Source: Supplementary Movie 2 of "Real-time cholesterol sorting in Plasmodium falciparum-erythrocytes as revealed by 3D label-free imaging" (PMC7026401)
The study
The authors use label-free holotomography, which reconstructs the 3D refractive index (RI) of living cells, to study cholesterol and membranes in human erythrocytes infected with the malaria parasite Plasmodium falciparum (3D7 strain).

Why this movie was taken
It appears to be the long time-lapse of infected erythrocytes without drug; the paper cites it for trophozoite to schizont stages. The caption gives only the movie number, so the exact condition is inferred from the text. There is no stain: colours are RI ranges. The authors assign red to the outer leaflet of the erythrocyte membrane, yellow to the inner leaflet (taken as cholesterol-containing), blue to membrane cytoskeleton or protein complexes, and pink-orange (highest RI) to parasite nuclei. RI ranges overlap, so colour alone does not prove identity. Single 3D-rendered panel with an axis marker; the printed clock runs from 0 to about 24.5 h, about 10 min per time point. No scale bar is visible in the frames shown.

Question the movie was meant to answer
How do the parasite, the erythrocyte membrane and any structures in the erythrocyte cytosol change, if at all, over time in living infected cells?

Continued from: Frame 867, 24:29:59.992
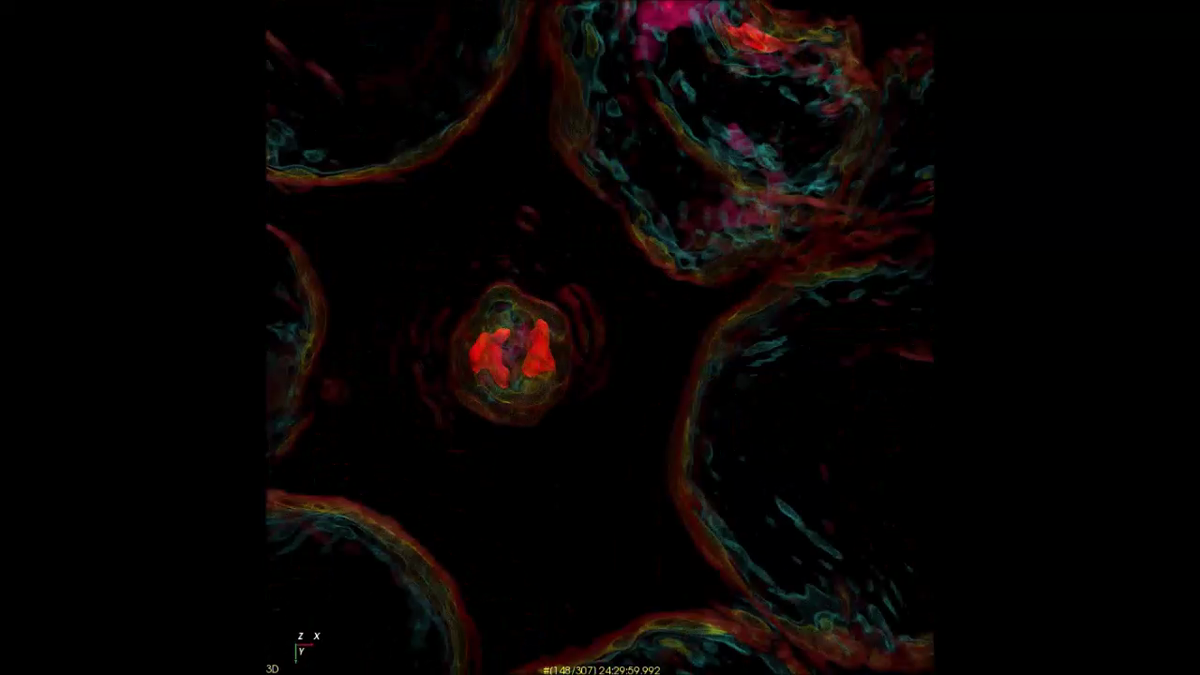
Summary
*Plasmodium falciparum* grows inside an erythrocyte that cannot renew itself. From other work, it digests haemoglobin, takes host lipids and exports proteins that remodel the host. Here, one erythrocyte begins (0:00) with a small, compact parasite near its membrane, probably a young trophozoite. Over the first nine hours the parasite's dense core enlarges about two- to fourfold in area and becomes lobed, and its envelope fills out, consistent with feeding and growth. Loose material and small bodies appear and disappear in the host cytosol. From 9:30 the dense interior repeatedly splits and rejoins: three bodies at 10:10, two at 13:10, a cluster at 14:40. These reversals fit turning and threshold effects better than completed nuclear divisions. Dense area peaks at 18:30, almost vanishes by 21:20 and partly returns by 24:30, but the envelope does not grow in the last hours. Meanwhile the host's visible outline shrinks in steps: nearly whole until 2:10, a dome by 3:20, a narrowed dome by 18:40, and only the parasite's round envelope with faint arcs from 20:10. An infected neighbour meets the host at a peak again and again from 9:00 to 14:10 and leaves by 15:20. No egress is seen.

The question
The movie answers partly. The parasite changes clearly, from one compact core (0:00) to a larger, divided dense interior (10:10, 14:40, 24:30), but neither a resolved schizont nor merozoites appear, and its final size is small for a schizont. The erythrocyte membrane also changes: the host's outline fades and retreats from about 2:10 onward, while uninfected cells in the same field keep sharp, closed outlines, and another infected cell (16:30) is equally faint. This fits the fall in haemoglobin and refractive index measured in infected erythrocytes (PMC2582953, PMC8889714), although tilt, shrinkage or lysis is not excluded. Not every infected cell fades: the buckled neighbour keeps a strong outline. Cytosolic structures are suggested by the detached ring at 3:40, the ringed projection at 10:10, the blunt extension at 13:10 and a ringed body on the envelope around 22:00 to 23:50. Refractive index alone cannot identify them as Maurer's clefts or tubules, or show cholesterol moving.

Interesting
First, the host's outline retreats over many hours while the parasite persists and regains dense contents by 24:30. Haemoglobin loss could erase the edge without rupture, or the erythrocyte could have collapsed or lysed; shape changes before egress take only minutes in other work (PMC3564835), so they do not explain it. Confidence in the retreat is high, in any cause low to moderate. A membrane dye, haemoglobin measured by absorption and a parasite viability reporter would separate these.

Second, an infected neighbour's membrane draws to a point at the same corner of the host, relaxes and re-forms from 9:00 to 14:10, then the cells part. This could mean weak adhesion by exported surface proteins, or only crowding, and the neighbour's rocking between two positions adds to the effect. Confidence is low to moderate; compare uninfected cells and PfEMP1-export mutants at equal density, or pull pairs apart with optical tweezers.

Third, dense bodies arrange around a less dense centre at about 20:10 and again at 24:30, inside an envelope that no longer grows. These may be nuclei around a food vacuole in an early schizont, haemozoin and dense cytoplasm, or a parasite that has stalled. Confidence is low; add a live DNA dye and polarised-light imaging of haemozoin, and follow the cell to egress.

